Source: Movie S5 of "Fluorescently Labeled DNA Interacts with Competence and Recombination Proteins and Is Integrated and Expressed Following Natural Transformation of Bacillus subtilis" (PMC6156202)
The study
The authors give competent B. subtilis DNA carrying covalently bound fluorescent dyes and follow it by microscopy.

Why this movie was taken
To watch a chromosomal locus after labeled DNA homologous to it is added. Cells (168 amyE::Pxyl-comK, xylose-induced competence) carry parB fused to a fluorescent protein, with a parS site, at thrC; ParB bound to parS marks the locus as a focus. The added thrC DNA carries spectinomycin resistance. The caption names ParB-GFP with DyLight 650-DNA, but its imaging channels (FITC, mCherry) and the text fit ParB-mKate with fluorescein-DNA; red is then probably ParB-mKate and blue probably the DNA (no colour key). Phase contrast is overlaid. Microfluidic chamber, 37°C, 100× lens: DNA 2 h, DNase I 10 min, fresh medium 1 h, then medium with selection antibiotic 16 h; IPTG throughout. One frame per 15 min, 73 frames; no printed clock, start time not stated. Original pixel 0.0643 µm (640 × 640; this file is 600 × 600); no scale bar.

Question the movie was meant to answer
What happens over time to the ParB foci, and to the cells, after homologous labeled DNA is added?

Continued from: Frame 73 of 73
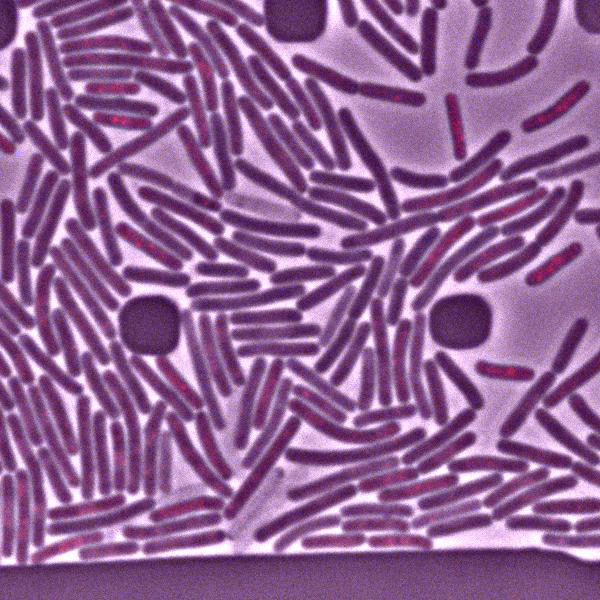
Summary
*B. subtilis* rods induced for competence by ComK can import single-stranded DNA, which RecA pairs with matching chromosome. Here ParB bound at *parS* marks *thrC*; replacement by the added *thrC* DNA could remove the focus and confer spectinomycin resistance. For about 3 h (frames 1–13), cells lengthened by roughly 14% every 15 minutes (doubling in about 80 minutes), divided and packed the chamber, helped by drifting arrivals. Most rods carried ParB foci, often two to four by 2¼ h, as expected from replication and segregation. Dissolved labeled DNA left the medium between frames 6 and 8, which places imaging near the start of the DNA step.

Elongation began to slow around 3¼ h (frames 13–14), close to when spectinomycin was due, fell to 3–4% per 15 minutes by 4½ h (frame 19) and was nearly nil by 7 h (frame 29), including in a rod lying in open medium. Spectinomycin blocking translation fits this timing; nutrient limitation remains possible. Crowd pressure and probably flow then caused most movement. Single rods lysed abruptly at about 6½ and 10 h, and two more together at about 15¼ h, while most stayed intact. By 18 h residents' foci were sparse and faint, probably through bleaching with little new ParB, and growth had not resumed.

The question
The movie answers this partly. It shows *thrC* foci retained through growth (frames 10, 19), then fading across arrested cells (frames 58–73), with occasional lysis. It does not show the fate of a recombined locus. I saw no probable DNA speck demonstrably inside a cell, and no lineage lost its foci and then grew out. Simultaneous softening with focus shifts (frames 20, 25) and one rod's intermittent focus (frames 51–58) show that a missing focus need not mean *parS* loss. Drifting cells and bleaching limit the test further, and the time of drug arrival is inferred, not shown. Uptake and replacement are neither demonstrated nor excluded.

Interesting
1. Two sister rods brightened in ParB as their growth slowed (frames 7–10), then lengthened only by about a third while neighbours more than doubled (frames 10–23). They could be competent cells in growth pause, or simply slow growers accumulating ParB. The slow growth is clear, its cause unknown. A *comG* promoter reporter and washout of xylose would test this.

2. Cells failed in two ways: a rod paled over about an hour and lost ParB only afterwards (frames 34–46), while two others became ghosts within 15 minutes (frames 61–62). This suggests slow leakage versus abrupt wall rupture; I am fairly sure of the difference. Paling is not always fatal: a front rod, pale at frames 29–41, kept its ParB and was as dense as its neighbours by frame 64, through recovery or because it had lain tilted. Propidium iodide, a membrane-potential dye, and autolysin or prophage mutants could separate causes.

3. At the end, some residents kept clearly more ParB than adjacent cells (frame 73). Uniform bleaching alone would not create this, so starting levels, residual synthesis or protein stability may differ. I am fairly sure of the variation, not its cause. Sparse imaging with a second, constitutive fluorescent protein would help.

